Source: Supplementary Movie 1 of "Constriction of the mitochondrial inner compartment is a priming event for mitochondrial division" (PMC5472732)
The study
The authors use time-lapse fluorescence imaging, mainly in cultured rat cortical neurons, to examine the inner compartment of mitochondria and how its shape relates to mitochondrial division.

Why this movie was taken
It is part of the basic description of mitochondria in neurons, with no drug treatment or change to the division machinery mentioned. A rat cortical neuron, 10 days in vitro (DIV10), was transfected with DsRed-mito, which labels the mitochondrial matrix, and kept at 5% CO2 and 37°C on an inverted widefield fluorescence microscope with LED illumination. Upper panel: DsRed-mito signal in greyscale, with the time in seconds printed. Lower panel: a red graph of DsRed-mito intensity, apparently the profile along the horizontal axis of the image above, changing with time. Images were taken every 5 s for 10 min; the usable frames run from 255 to 550 s. The file has more frames than time points, so many are repeats. No scale bar is given.

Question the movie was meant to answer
How do the shape and matrix signal of a mitochondrion in a neuron behave over several minutes?

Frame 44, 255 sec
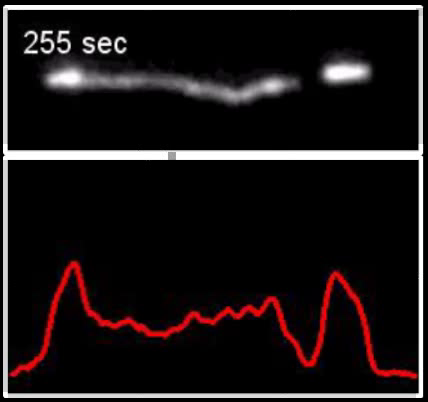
The neuron holds its mitochondria along a thin process, probably an axon or dendrite, where they supply ATP and buffer calcium locally. Each has an outer membrane and an inner membrane, the latter folded into cristae and enclosing the matrix, where DsRed-mito resides. In other work, Drp1 assembles on the outer membrane and, often at ER contacts, constricts and divides the organelle, while mitofusins and OPA1 fuse membranes. How the inner compartment narrows is less settled, and this recording asks how matrix shape behaves without any intervention. Because the mitochondrial tube is close to or below the resolution limit in width, matrix signal along it reports roughly how much matrix lies at each point, so a local dip can mean narrowing.

At 255 s one long, gently bent mitochondrion lies beside a short, compact one. The long one holds most matrix in a swollen end, then thins into a dimmer but unbroken shaft, with a smaller swelling near its tapering other tip; its matrix is probably continuous, though unevenly distributed. Between the two organelles the signal falls almost to background, so their matrices appear separate. They may be independent neighbours or products of an earlier division; a matrix marker cannot show whether outer membrane still bridges the gap.

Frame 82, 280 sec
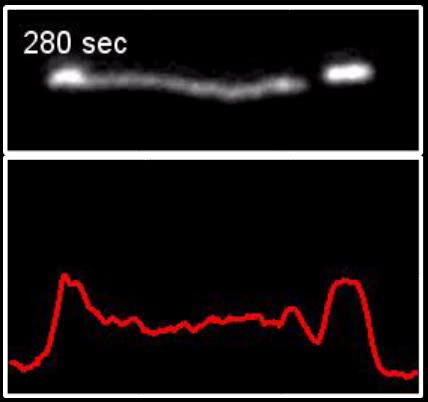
The long mitochondrion reaches toward its short neighbour, partly by straightening. Its near tip advances and the bend behind it becomes shallower, while the swollen far end shifts only slightly, so most of the movement is in the near part. The small swelling travels forward with the tip and becomes less prominent. Slack in the tube is probably being taken up by a pull near the tip; in other work kinesin and dynein move neuronal mitochondria along microtubules, but relaxation of a flexible tube or slight movement of the neurite could do the same.

The matrix also spreads more evenly inside the short mitochondrion, where DsRed-mito goes from one off-centre peak to a plateau, perhaps through reshaping or a small tilt. The gap narrows and its minimum rises, but blur from two closer ends can explain that. A dip persists, so the matrices still look separate, with no evidence of fusion. The shaft keeps its signal throughout, with no lasting constriction.

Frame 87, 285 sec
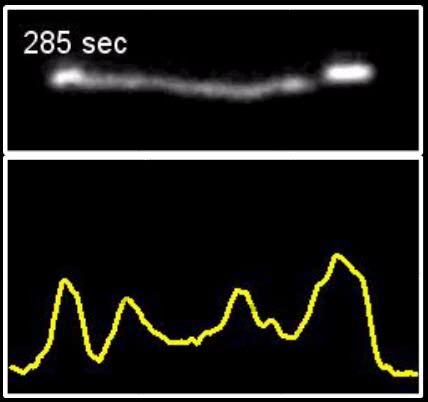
The long mitochondrion keeps reaching toward its short neighbour, and the two are now nearly touching. Its bend and small swelling both move forward with the tip, while the swollen far end and the short organelle barely shift, which fits a pull near the tip or slack passing along a flexible tube. Faint DsRed-mito signal spans the gap. Blur from two close ends could produce this, so contact, let alone fusion, is unproven.

The intensity profile changes abruptly, from a fairly even shaft to separate peaks with deep troughs, one just beside the swollen end. If real, the matrix has gathered into beads with narrowed segments between them within about 5 s, and the altered trace style may be the authors' flag for such constriction. The organelle pictured here, however, still has an unbroken shaft, and its small swelling lies where the profile dips. Image and graph may be out of step, so matrix constriction remains only a possibility at this point.

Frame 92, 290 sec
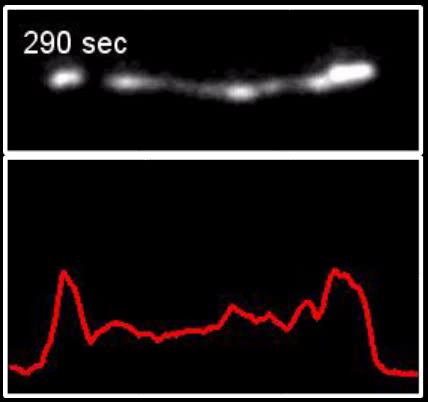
The long mitochondrion abruptly constricts its matrix at several places. Within one 5 s interval, its even shaft becomes beads: DsRed-mito concentrates in a spot beside the swollen end and another at the bend, while the segments between them dim. The total signal hardly changes, so matrix is probably squeezed sideways along the tube; a focus shift explains this less well. Next to the swollen end, signal falls almost to background, so the inner compartment is either extremely thin or divided there; the unlabelled outer membrane may still be continuous. In other work, calcium entry into the matrix, with counter-ions and water, can raise membrane tension and bead mitochondria reversibly within seconds, without the usual division machinery, although mechanical stress can do so too (PMC13627768); no ion is measured here.

The near tip now meets the short mitochondrion with continuous signal, showing contact or overlap but not proving fusion.

The beaded profile shown at 285 s matches this organelle, so the graph was running ahead of the image; the latest trace, with a shallower trough beside the swollen end, probably anticipates partial recovery.

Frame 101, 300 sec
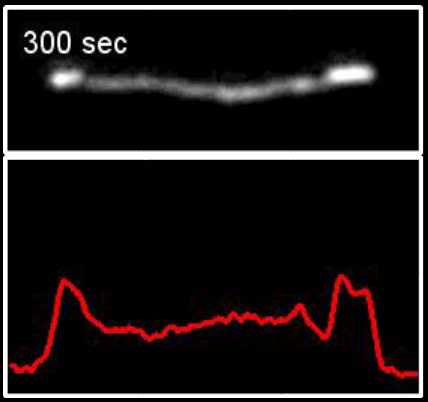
The long mitochondrion reverses its constrictions and redistributes its matrix along the shaft. Recovery takes 5–10 s: by 295 s the bead beside the swollen end has dispersed and DsRed-mito in the near-dark neck is back to more than half its resting level, and by 300 s to nearly all of it. The bead at the bend has largely spread out too, leaving an almost even tube. Such quick refilling favours a transient pinch in an inner compartment that stayed connected, and makes the possible division raised at 290 s unlikely, although very rapid re-fusion cannot be excluded. Water and ions probably left the swollen stretches as inner-membrane tension eased, but a matrix marker cannot show this.

At the other end, the small swelling backs away from the short mitochondrion and the dip between them deepens, without reaching background. The tip is probably slipping back after its advance, so the contact looks loose rather than a stable fusion; a narrowing neck between joined matrices would look similar. The graph still runs about one time point ahead and deepens this dip further.

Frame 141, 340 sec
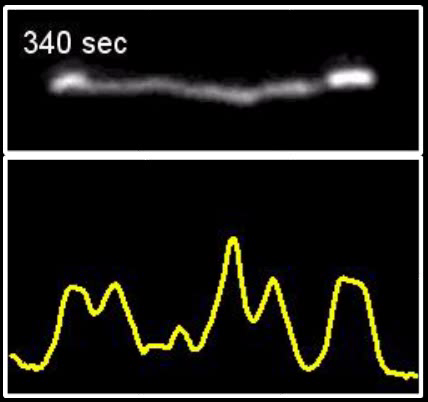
The long mitochondrion spends these 40 s at rest, its matrix spread almost evenly along an unbroken shaft, with fluctuations no larger than ordinary flicker. This sustained recovery strengthens the case that the pinching at 290 s was reversible rather than a division. Inner-membrane tension and matrix volume have probably returned to balance, though neither is measured. DsRed-mito in the swollen end elongates and tilts, perhaps as that end turns slightly.

The near tip stays close to the short mitochondrion without backing away further. A dip separates them throughout, varying in depth but never reaching background, so they seem to remain loosely apposed, with no sign of matrix fusion.

At 340 s the profile turns beaded again, with peaks near the swollen end and the bend, while the pictured shaft is still continuous. Since the graph led the image before, it probably foretells a second constriction within 5 s, about 55 s after the first. Its altered style returns too, supporting its use as a constriction flag.

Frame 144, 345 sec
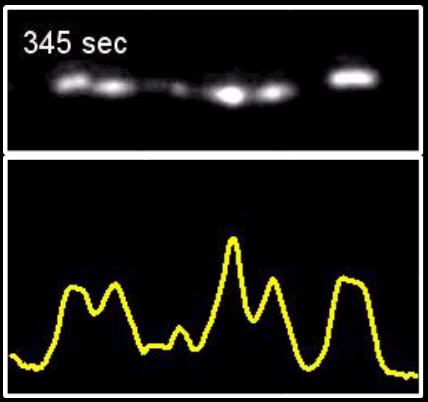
The long mitochondrion constricts its matrix a second time, as the graph foretold, and more extensively than at 290 s. Within 5 s DsRed-mito gathers into beads beside the swollen end, at the bend and near the tip, brightest at the bend. Most of the mid-shaft thins to roughly half its resting signal, leaving a faint small bead between two deeper narrowings. Brightening beside dimming again points to matrix being squeezed along the tube rather than lost. Beads recur beside the swollen end and at the bend, so some sites may be predisposed, but the deepest narrowing has moved from the swollen end's neck to mid-shaft. A faint thread still links some beads, so division is not shown.

The short mitochondrion keeps its shape and brightness, arguing against a focus shift and suggesting that the trigger, perhaps ion entry, acts within one inner compartment. The near tip's matrix pulls back, opening a dark gap. This favours two separate matrices, although a very thin neck could escape detection.

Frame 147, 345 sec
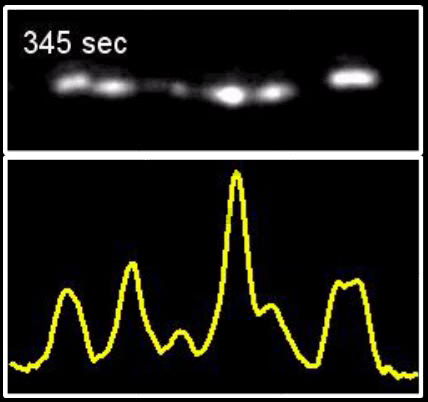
The pictured organelles have not changed, but the profile has moved on and no longer matches them. Since the graph has led the image before, it probably shows the long mitochondrion at 350 s, with its second constriction deepening rather than recovering. The first episode was already refilling 5 s after its onset, so this one would be longer as well as more extensive.

In the trace, the neck beside the swollen end falls almost to background, and the neighbouring bead sits farther along the shaft. The bend's DsRed-mito peak rises steeply while the tip's bead shrinks to a shoulder on it. Matrix is probably draining from the tip into the bend through a connection that is still open, but the tip loses less than a third of what the bend gains, so the tip cannot be the only source. The faint mid-shaft bead persists between deep troughs. The short mitochondrion's plateau stays about the same height, so the swelling and narrowing probably remain confined to one organelle. Near-background necks could be very thin matrix or true inner-membrane separation; refilling would favour the first.

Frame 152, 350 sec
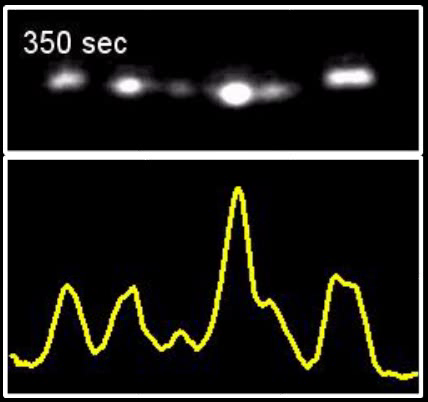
The long mitochondrion deepens its second constriction, confirming what the graph forecast. The bead beside the swollen end shifts farther along the shaft, leaving a neck where DsRed-mito falls almost to background. The bend swells and gains over a third more signal while the tip dims, so some matrix protein is probably still passing from tip to bend. The tip's loss covers less than a third of that gain; the swollen end and its emptying neck lose about as much again, and the rest may only be thick, rounded matrix showing more brightly. Water entry alone would enlarge the bend without adding DsRed, so the inner compartment is probably still connected at least from tip to bend. The neck beside the swollen end is less certain: it could be a very thin matrix thread or an inner-membrane separation, and the outer membrane is unseen.

The short mitochondrion barely changes, again placing the cause within one organelle. This episode has already outlasted the first, which was refilling after 5 s. The graph, probably showing 355 s, has a lower bend peak and a broader, lower bead near the swollen end, but the troughs remain deep: a hint of relaxation, not yet recovery.

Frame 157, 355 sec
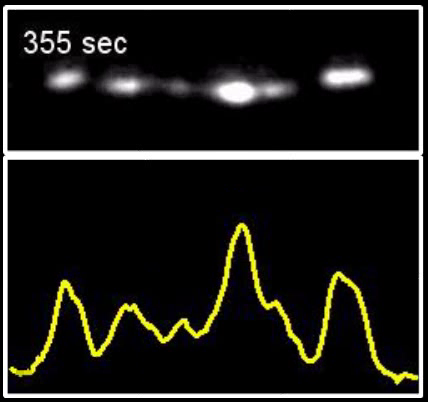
The long mitochondrion begins to relax its second constriction, slowly and unevenly. The bead nearest the swollen end dims and spreads along the shaft, and the bend's bead widens. A faint DsRed-mito thread now links both with the small mid-shaft bead. Matrix is probably seeping back from the beads into the narrowed segments, so this stretch of the inner compartment most likely stayed connected. Bleaching or a focus shift fits poorly, because the short mitochondrion keeps its brightness.

The neck beside the swollen end lags behind, still nearly empty of matrix. Here a very thin thread and an inner-membrane separation remain equally open; after the first episode this neck had already regained about half its lost signal within 5 s. Perhaps the force or ion load is larger this time, or the narrowing is held locally, but neither is measured.

The graph, probably showing 360 s, lowers the bend's peak and raises the mid-shaft slightly but leaves that neck deep, suggesting that recovery will continue from mid-shaft first.

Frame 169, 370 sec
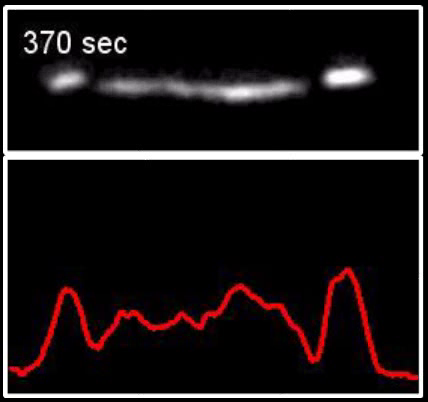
The long mitochondrion finishes relaxing its second constriction along most of its length, but not beside the swollen end. The bend's bead shrinks stepwise over 15 s while DsRed-mito refills the mid-shaft and the tip, which extends again toward the short mitochondrion. Loss from the bead alongside gain in its neighbours supports an inner compartment that stayed open from the shaft to the tip; ion and water efflux could drive the relaxation, but neither is measured. Recovery takes about 15–20 s, against 5–10 s after the first episode.

The neck beside the swollen end stays nearly dark, some 25 s after onset, and the swollen end keeps roughly its own signal. The persistent gap makes inner-membrane separation there more plausible than before, though a very thin thread remains possible and the outer membrane is unseen. The profile, now matching the image, has returned to its usual style, so the authors probably count the episode as over. The short mitochondrion remains separate and largely unchanged.

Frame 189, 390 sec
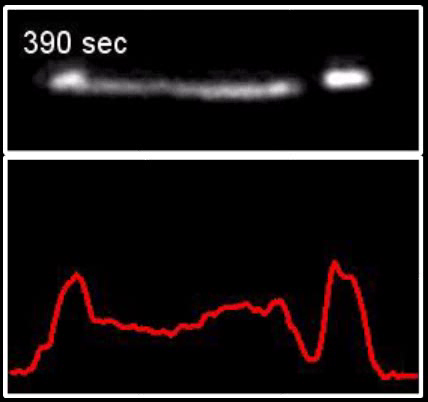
The long mitochondrion reopens the last narrowed stretch of its matrix, the neck beside the swollen end, and does so abruptly. After staying almost empty for about 20 s, the neck regains its usual DsRed-mito signal mostly between 370 and 375 s, and no dark break remains at 380 s. The swollen end, which had lost signal while the neck was closed, recovers it by 390 s as the bend's bead flattens. This fits matrix flowing back through a reopened thread and weakens the inner-membrane separation I considered more plausible at 370 s. Separation followed by rapid re-fusion, or two ends sliding into overlap as the swollen end shifts slightly toward the shaft, could still look like this.

The shaft is again one continuous tube, although the bend and tip stay brighter than mid-shaft. The neck takes about 30 s from onset to recover, against 15–20 s for mid-shaft, so relaxation probably depends on local membrane tension or constraint as well as any organelle-wide ion change. The short mitochondrion stays separate across a persistent dark gap, so the recovered continuity is confined to the long one.

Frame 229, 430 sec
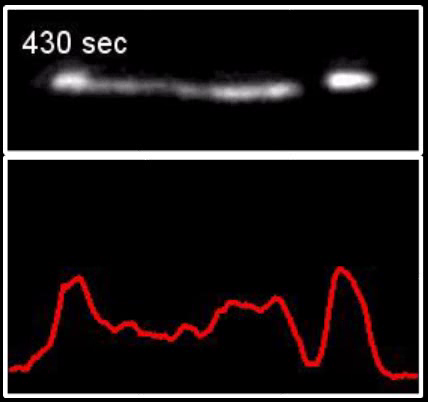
The long mitochondrion rests for these 40 s, with no third constriction. Its matrix stays continuous from the swollen end to the tip, and the reopened neck keeps its DsRed-mito signal, which strengthens the view that the second episode was also reversible. Mid-shaft dips briefly at 420 s but is back to its usual level by 430 s, and the trace keeps its usual style, so nothing yet points to a new episode.

The bend and tip stay brighter than mid-shaft throughout. Mid-shaft and the bend-and-tip part each hold about as much matrix in total as before the second constriction, so the protein squeezed aside has returned; the bend and tip probably look brighter because the tip has stayed drawn back from the short mitochondrion, packing the same matrix into a shorter stretch.

The second constriction began 55 s after the first, but 85 s have now passed without another. That argues against a fixed rhythm and fits occasional triggers, perhaps bursts of ion entry, though two episodes are too few to judge. The short mitochondrion stays separate across a steady dark gap.

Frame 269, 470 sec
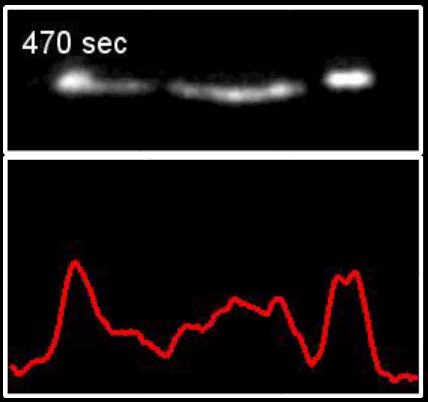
The long mitochondrion now narrows its matrix at one place, mid-shaft, in a way unlike the two earlier episodes. DsRed-mito there drops between 440 and 445 s from about four-fifths to three-fifths of the signal in the neighbouring shaft, holds near that level through 460 s, and reaches about half by 470 s, when an almost dark gap shows between two tapering ends. This stretch was already the dimmest part of the resting shaft, so it may have been thin, and vulnerable, from the start.

The earlier constrictions beaded much of the tube within 5 s. This one stays at one site and deepens over some 25 s, leaves the bend and tip largely unchanged, and lacks the altered trace style, so a local process is more likely than an organelle-wide swelling. Division machinery such as Drp1 at an ER contact could do this, though neither is labelled. The second episode also narrowed this spot, perhaps leaving it predisposed.

The profile still holds signal well above background, so a thin matrix thread, or blur from two close ends, remains possible and division is unproven. The short mitochondrion stays bright, arguing against defocus. Refilling would again indicate a reversible narrowing; ends moving apart would favour division.

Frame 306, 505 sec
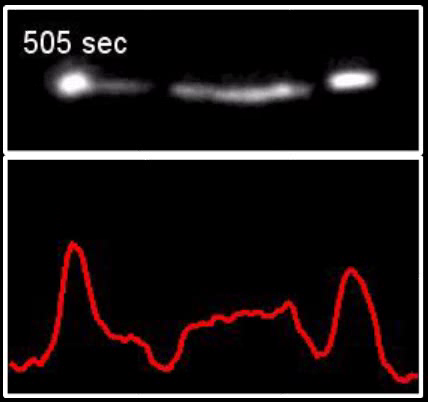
The long mitochondrion keeps its mid-shaft narrowing but does not tighten it steadily. DsRed-mito at the gap swings between about half and two-thirds of the neighbouring shaft's signal from 475 to 490 s, falls lower at 495 s, returns to two-thirds at 500 s, then opens into a wider gap within 5 s. At 505 s the gap is as empty as the one separating this organelle from its short neighbour, making inner-membrane separation more plausible than at 470 s. The partial refilling suggests that a thin matrix thread persisted until 500 s, although two already separate ends sliding together would look similar.

As the gap opens, the swollen end rounds up and brightens by over a quarter while its remaining stretch of shaft dims by about as much, so matrix has probably drawn back toward it; at 500 s the exchange had briefly run the other way. The steady short mitochondrion argues against a field-wide focus change. Beyond the gap, the bend's signal evens out, so that part stays connected within itself.

Local constriction followed by division could explain this, but so could another reversible pinch. One time point and an unseen outer membrane cannot decide; continued separation would.

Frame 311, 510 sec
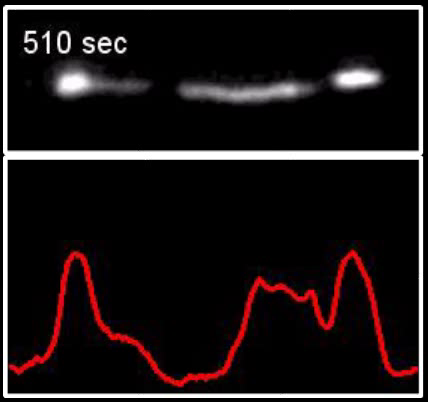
The long mitochondrion now appears to come apart mid-shaft: the matrix gap widens again at 510 s and stays near background. Most of the widening comes from the bend-and-tip part, whose cut end, bend and tip all shift toward the short mitochondrion while the swollen end stays in place. Movement of this part as a unit is the sign of division I set out at 470 s, and it fits separated matrices better than another pinch. The short mitochondrion shifts the same way by a similar amount, so a shared pull, perhaps by microtubule motors or neurite movement, may be helping to part the two halves. An outer-membrane tube could still join them unseen, and so could a matrix thread too thin to detect.

The graph again no longer matches the image, and probably runs ahead. Its much wider trough and shorter, higher bend-and-tip plateau suggest that this part will move farther away and shorten, concentrating its matrix, while the swollen end stays put.

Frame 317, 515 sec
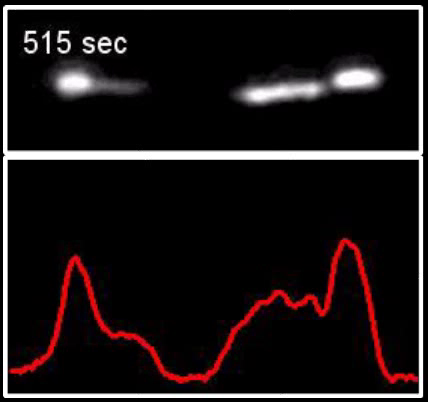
The long mitochondrion's two parts now separate decisively, so division is the best reading. Within 5 s the bend-and-tip part draws its cut end back to about where the bend was, while its tip advances only slightly toward the short mitochondrion. This part loses about a third of its length, straightens and brightens, as the graph forecast; its DsRed-mito has probably been concentrated rather than lost. Unlike the shift as a unit at 510 s, this is mainly shortening, as expected if a stretched tube recoils once released. Folding back at the bend or tilting out of plane could look similar.

The swollen end and its dim stub stay in place without recoiling, perhaps because they are anchored or under less tension. The wide gap at background makes a matrix bridge unlikely, though a thin outer-membrane tether could remain unseen.

The tip nears the short mitochondrion, but a dip still argues against matrix fusion. The graph, probably showing 520 s, suggests the shortened part will partly re-extend without closing the gap.

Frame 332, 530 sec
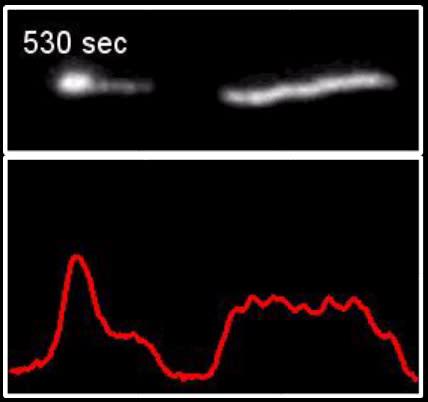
The short mitochondrion apparently joins the bend-and-tip part released by the division, and the two now look like one tube. At 520 s that part re-extends, as the graph forecast, and presses against its neighbour, which is still compact and bright. By 525 s the short organelle's DsRed-mito peak has dropped by over a third and spread into a single, nearly even tube, which also reaches beyond the neighbour's former far end; the evenness persists at 530 s. Fusion of both membranes would allow such levelling. However, the combined signal stays nearly constant and the bend-and-tip part itself gains less than a tenth, so much of the change could be the short organelle stretching into a thinner tube against its neighbour. The contact at 290 s also looked continuous, then parted, so fusion is plausible rather than shown.

In other work, mitofusins join the outer membranes and OPA1 the inner ones, and touching mitochondria can couple electrically without exchanging matrix protein (PMC3981180); none of this is measured here.

The swollen end stays apart across a gap that narrows but remains at background, further supporting division. If the new contact is a true fusion, part of one mitochondrion has been transferred to another.

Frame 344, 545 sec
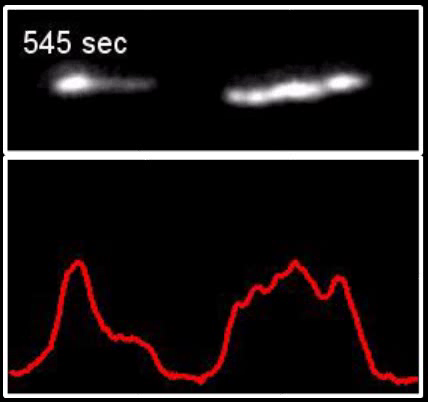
The apparently joined mitochondrion holds its shape until 540 s, then contracts lengthwise within about 5 s. Its far end pulls back while the end facing the division gap barely moves, and it loses nearly a fifth of its length. DsRed-mito brightens in the middle and near the far end while the total stays about the same, so matrix has probably been packed into a shorter tube, perhaps as a pull on that end eased. Tilting out of plane could look similar.

The shallow dip beside the bright far end could be mild unevenness in one shared matrix. It could equally be the short mitochondrion becoming compact again after stretching alongside its neighbour, although the stretch beyond the dip now holds less signal than the short organelle did alone. Together with the 15–20 s of near-even signal, this keeps fusion plausible, but brief or no inner-membrane fusion is also possible. The dip is much shallower than the earlier constrictions.

The swollen end and its stub stay put across a gap at background, now 30 s after the parts separated decisively, which strengthens division.

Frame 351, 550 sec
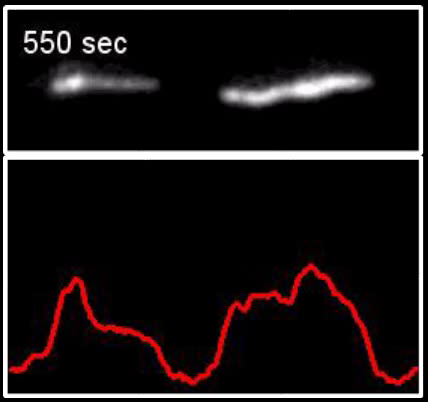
The apparently joined mitochondrion relaxes from its contraction and spreads its matrix again. It lengthens slightly at both ends, while the bright spot and dip near its far end merge into a smooth slope within 5 s. Loss of that dip favours one shared matrix over the short mitochondrion becoming compact again, so fusion regains some support. However, a shallower dip now lies farther back along the tube, so two organelles that overlap and slide could still look similar.

The swollen end dims while its stub gains almost exactly the same amount of signal and extends a little, so matrix has probably flowed into the stub through an open inner compartment. The gap narrows but stays at background, so the separation has lasted 35 s, to the end of the recording.

Overall, this untreated neuron's mitochondrion reversed two rapid, multi-site matrix constrictions, but probably divided after a more gradual, local one. The constrictions therefore need not commit it to division. The second included the place that later parted, but that stretch was already the thinnest part of the resting shaft, so it need not have been weakened by the constriction.

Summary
Mitochondria in a neuron's process supply ATP and buffer calcium. Their inner compartment can change shape, exchange material by fusion and separate by division. At 255 s, one long mitochondrion lies beside a short one. By 290 s its matrix gathers abruptly into beads with narrow necks between them, then spreads out again by 300 s. At 345 s a second, wider constriction beads the tube and thins mid-shaft to about half its signal. Mid-shaft refills by about 365–370 s and the neck beside the swollen end, abruptly, by 375–380 s. From 445 s a different, more gradual narrowing develops at one place in mid-shaft. It fluctuates, partly refills at 500 s, and by 505 s is as empty as the gap between separate organelles. At 510–515 s the far part moves away and shortens, so division is likely. From 525 s that part and the short mitochondrion look like one tube, which may be fusion, while the division gap persists to 550 s. Ion entry, Drp1, mitofusins and OPA1 are candidate causes from other work; none is measured here.

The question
The movie answers this clearly for matrix signal and partly for shape. In an untreated neuron, matrix distribution is dynamic: it is quiet for tens of seconds, then beads within 5 s and recovers in about 5–10 s the first time and 20–35 s the second (290–300 s; 345–380 s). Beads brighten while necks dim, necks later refill, and total signal changes by less than a tenth, so matrix is redistributed rather than lost. Two such episodes, the only ones the authors' altered trace style marks, reversed without lasting separation. The likely division followed a local narrowing (445–515 s) without that style. Constriction therefore need not lead directly to division. One widefield matrix marker cannot show the outer membrane or distinguish a very thin neck from inner-membrane separation, and this is one organelle. In other recordings of the same study, neurons expressing dominant-negative Drp1 still show fast, reversible matrix beading. In one such neuron an outer-membrane marker stayed almost even through one episode but beaded with the matrix in another. Beading like this therefore probably does not need normal Drp1 activity, and can narrow the inner compartment alone.

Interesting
1. The mitochondrion came apart, about 165 s later, at one of the narrowings of the second constriction. An earlier constriction may weaken a site. But this was also the dimmest stretch of the resting shaft from 255 s, so a pre-existing thin place could explain both. Confidence is low, because this is one case. Mapping resting width, constriction and division sites in many mitochondria, with labelled Drp1, ER and outer membrane, would test it.

2. The long mitochondrion beaded while its neighbour kept its shape and brightness, so the trigger probably acts within one organelle. I am fairly confident of the difference, but not of its cause. In other work calcium entry can bead mitochondria within seconds, though mechanical stress can too (PMC13627768). Matrix calcium and membrane-potential sensors, combined with blocking the calcium uniporter, would test ion entry.

3. After division, the far part shortened and brightened, then apparently joined its neighbour within about 10 s. Released tension or a newly formed end might favour fusion; division followed by fusion is a common sequence in other cells (PMC3359327). Shortening is well supported, though tilt is possible. Fusion is less certain: most of the levelling occurred within the short organelle's own half, which could simply have stretched, and an earlier contact at 290 s also looked continuous before parting. Photoactivating matrix GFP in one partner would test mixing, and laser cutting would test tension.

